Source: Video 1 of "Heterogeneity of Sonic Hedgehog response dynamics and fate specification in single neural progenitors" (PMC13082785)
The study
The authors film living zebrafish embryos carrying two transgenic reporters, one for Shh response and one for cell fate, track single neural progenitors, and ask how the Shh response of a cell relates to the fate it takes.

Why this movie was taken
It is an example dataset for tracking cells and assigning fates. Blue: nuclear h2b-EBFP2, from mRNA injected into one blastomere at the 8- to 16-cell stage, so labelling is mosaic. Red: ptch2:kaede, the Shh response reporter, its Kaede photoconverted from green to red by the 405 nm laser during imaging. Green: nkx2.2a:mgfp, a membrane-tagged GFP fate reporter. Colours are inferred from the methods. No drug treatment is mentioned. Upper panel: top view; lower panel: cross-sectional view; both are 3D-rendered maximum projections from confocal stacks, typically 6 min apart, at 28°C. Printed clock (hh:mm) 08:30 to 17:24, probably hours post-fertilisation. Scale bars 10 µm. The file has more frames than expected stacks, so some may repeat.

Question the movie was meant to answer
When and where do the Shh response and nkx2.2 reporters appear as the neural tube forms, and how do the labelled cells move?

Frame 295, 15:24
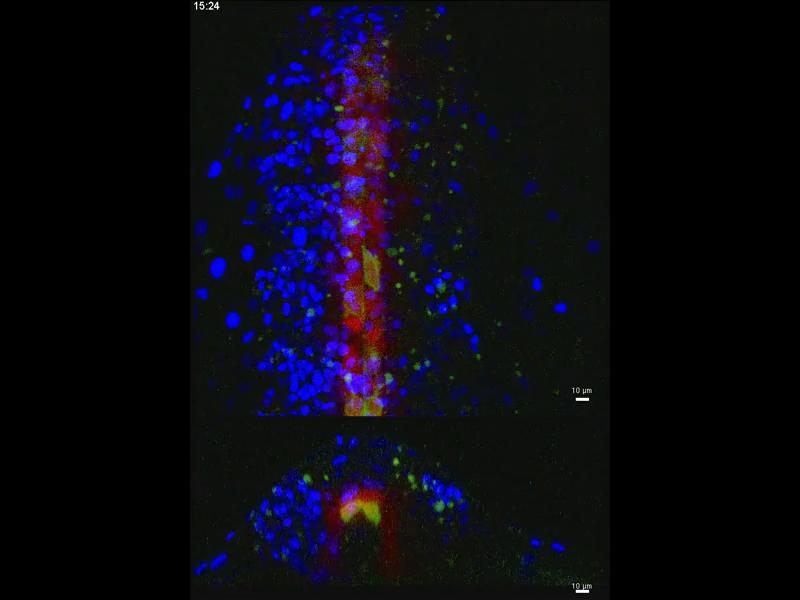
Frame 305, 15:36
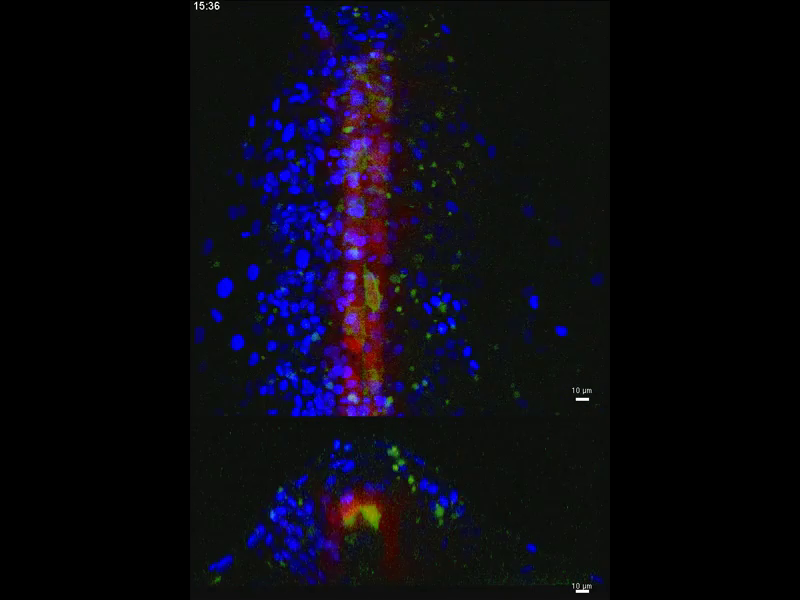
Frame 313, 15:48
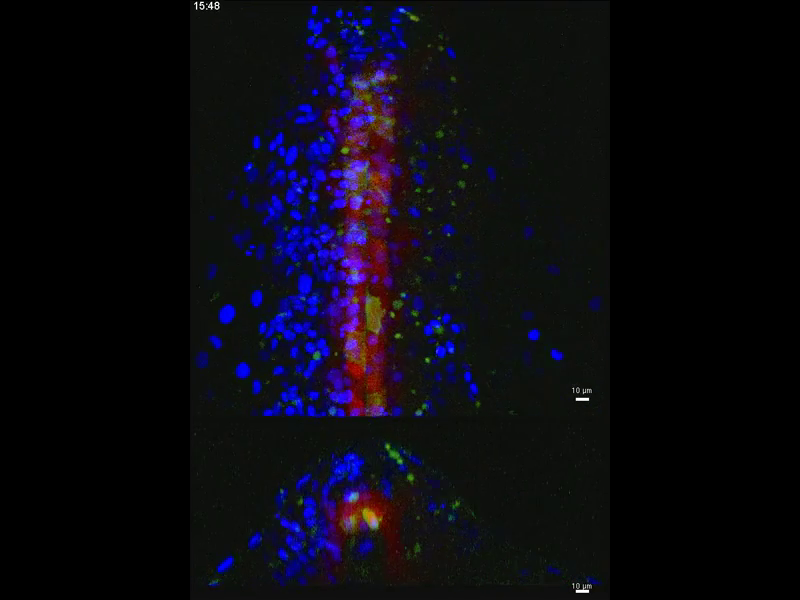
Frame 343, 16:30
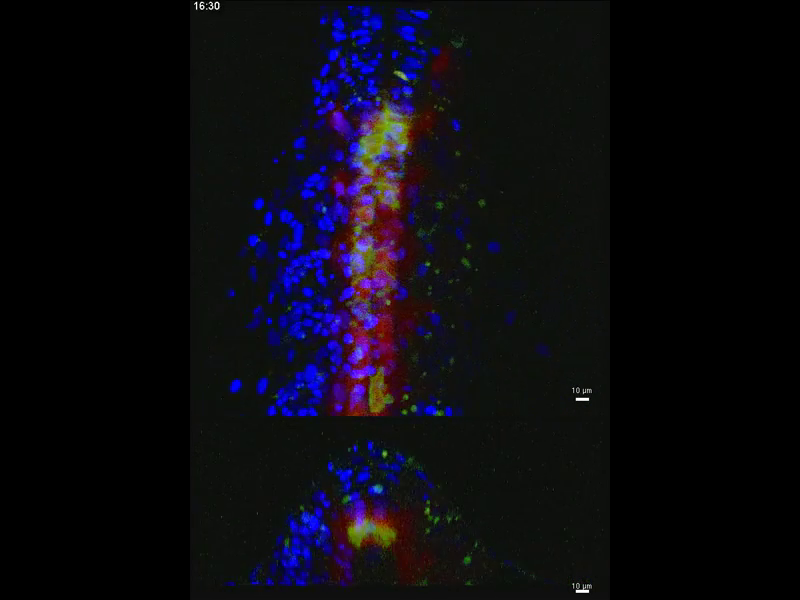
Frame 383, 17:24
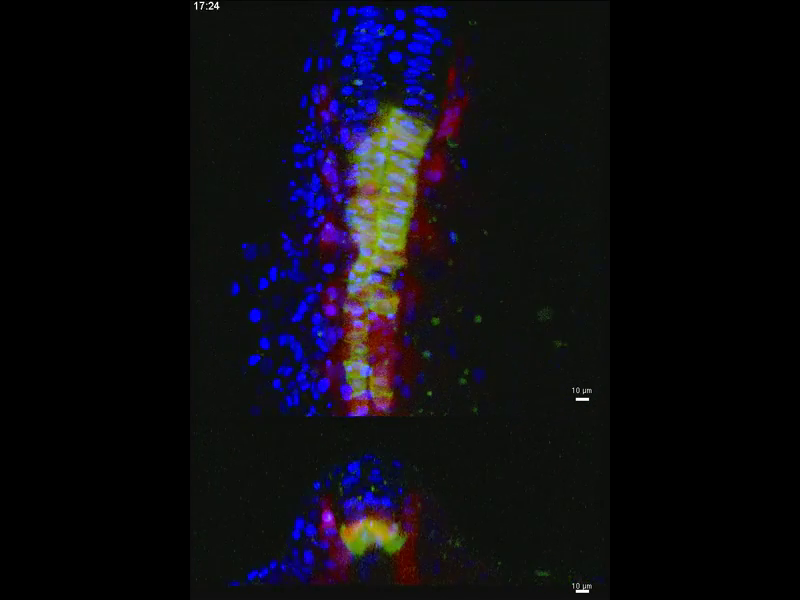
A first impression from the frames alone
Nkx2.2a:mgfp peak lies ventrolateral to the ptch2:kaede peak instead of inside it. Seen: from about 15:24, mGFP is strongest in lobes hugging the sides and top of the dark core, while the Kaede-dominant part of the cap sits above them. At 17:24 the lobes carry relatively little Kaede and the dorsal cap is mixed. A simple threshold reading, in which nkx2.2a needs more Shh than ptch2, predicts that Kaede is also highest nearest the source. Inference: the ventral cells may have lowered their ptch2 response while committing to fate (known from other work: floor plate can become less responsive to Shh), or the more dorsal cells may have had longer exposure. A strong alternative is that 405 nm light converts Kaede less well at depth, so deep Kaede would look like GFP, or that red is lost with depth.

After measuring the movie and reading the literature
Fate reporter sits just below Shh-response reporter
In one zebrafish embryo, the lowest part of the floor-plate fate reporter's territory, resting on the notochord, carries about half the red Shh-response signal of its upper part, but the cause was not tested and the offset is only a few micrometres.

The cause of this pattern could not be tested: there is no Kaede-only sibling, raw stack, colour bead or membrane label, and no other supplied movie carries nkx2.2a. Everything below is one embryo and one cross-section view.

The lateral floor plate is the nkx2.2a-positive tissue beside the midline, resting on the notochord. The first reader saw its membrane GFP peak in lobes below the red Shh-response reporter and suggested that cells nearest the source had turned their response down.

What is seen: across the green domain, red is lower in the ventral third than in the dorsal third in 22 of 22 stacks from 15:24. The median ratio is 0.59 uncorrected and 0.47 after bleed correction, and the drop survives trimming the edges. The middle of the green domain lies 4.8 µm below the red peak uncorrected, 6.2 µm corrected. Red reaches about 10 µm further dorsally, green about 4 µm further ventrally.

What is not seen: green is brighter ventrally in only 6 of 22 stacks, the midline is as green and as offset as the sides, and uncorrected red is higher inside the dorsal part of the green domain than just above it in 21 of 22. So the fate reporter does not peak in ventrolateral lobes outside the red; it lies within a wider red field that fades at its lowest edge.

Poor conversion or red loss at depth is unlikely. In 17 clean stacks, red side tissue at the same depth keeps 92% of its red and shows no green, and the lobe falls more in 17 of 17. The side tissue lies under different cells, so the control is imperfect.

A fall in response is not shown. Lobe red declines only slightly, at shifting axial positions. The paper treats Kaede as stable, so its level is a record of past response. Its tracked LFP keeps gaining Kaede, and average LFP Kaede is at or above pMN in all four plotted datasets. In Video 2 Kaede lies ventral to GFP, on the notochord.

My best inference is lateral floor plate nested in a broader ptch2 field, with membrane GFP outlasting cytoplasmic Kaede in thin cell ends. Nuclear positions support this only weakly (16 of 39 dorsal, 9 ventral). A colour-focus shift of a few micrometres is a serious rival, since the offset has one sign everywhere. A true Kaede deficit remains possible.

All seven figures were opened. Domain order is already in Figs 1A and 6B; the red drop is not plotted. Earlier ventral shut-off is published, in work whose phases are labelled from 24 hpf.

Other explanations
1. Axial optics (colour-focus shift, blur, display blending): about 28%. FOR: the shift is along z, has the same sign in left, middle and right thirds (21-22 of 22 each), and a red-green shift of about 4 µm could make the whole ventral-edge difference. AGAINST: left and right corrected offsets differ by a median 2.5 µm within a stack, and top and bottom edges differ by unequal amounts. Not excluded. In my first draft I leaned too much on left-right differences.

2. Ventral-most cells really accumulated less Kaede (weaker, later or earlier-ending response): about 20%. FOR: twofold less red at level green in 22 of 22, robust to bleed factor; slight decline in lobe red; published earlier shut-off of ventral cord (PMC6733594). AGAINST: one tracked LFP in Fig 1E keeps gaining Kaede; average LFP Kaede is at or above pMN in 4 of 4 datasets plotted; Video 2 Kaede is ventral, 13 of 13; no clear fall here.

3. Depth: unconverted Kaede or red loss: about 4%. In 17 clean stacks, Kaede-positive side tissue has ventral/dorsal red 0.92 (0.70-1.22) and no green (median -3) at lobe depth; the lobe ratio is lower than the pillar's in 17 of 17, raw and corrected. Caveat: the pillars lie under different tissue.

4. Mixtures, or low-Kaede MFP cells inside the cap: about 6%, untestable without shh reporter.

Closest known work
Nearest opened: PMC6733594 (passages). ptc2:Kaede photoconversion in zebrafish cord: Hh response is highest ventrally early, then ends earlier ventrally than dorsally. Same reporter gene and same idea. Different: the phases I read are labelled 24, 48 and 72 hpf, no nkx2.2a reporter in what I read. It cites Ribes et al. 2010 (floor plate, chick and mouse), which I did not open.

PMC13082785 (source): LFP position and domain order are already drawn and plotted.

PMC3369957 (passages): LFP progenitors continue to respond while KA'' cells attenuate, with Ptc1-Kaede.

PMC2879390 (passages): sustained Shh needed for ventral identity in chick and mouse.

Left as new: only the measured twofold red drop across the nkx2.2a domain at 15.4-17.5 on the clock, in one embryo, cause unknown.

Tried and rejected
Single-pixel peak offset: unstable, sometimes on debris, 0 or negative in 8 of 22. First Video 2 profiles contaminated by the white dot, replaced by masked ones. Videos 3-4: no cross-section. Nuclear position: 39 nuclei, weak. First pillar values included stacks where the mask caught only part of the cap; repeated on 17 clean stacks. Rejected parts of the first reading: a ventral green peak (6 of 22), a lateral one, and red lying outside the green domain.

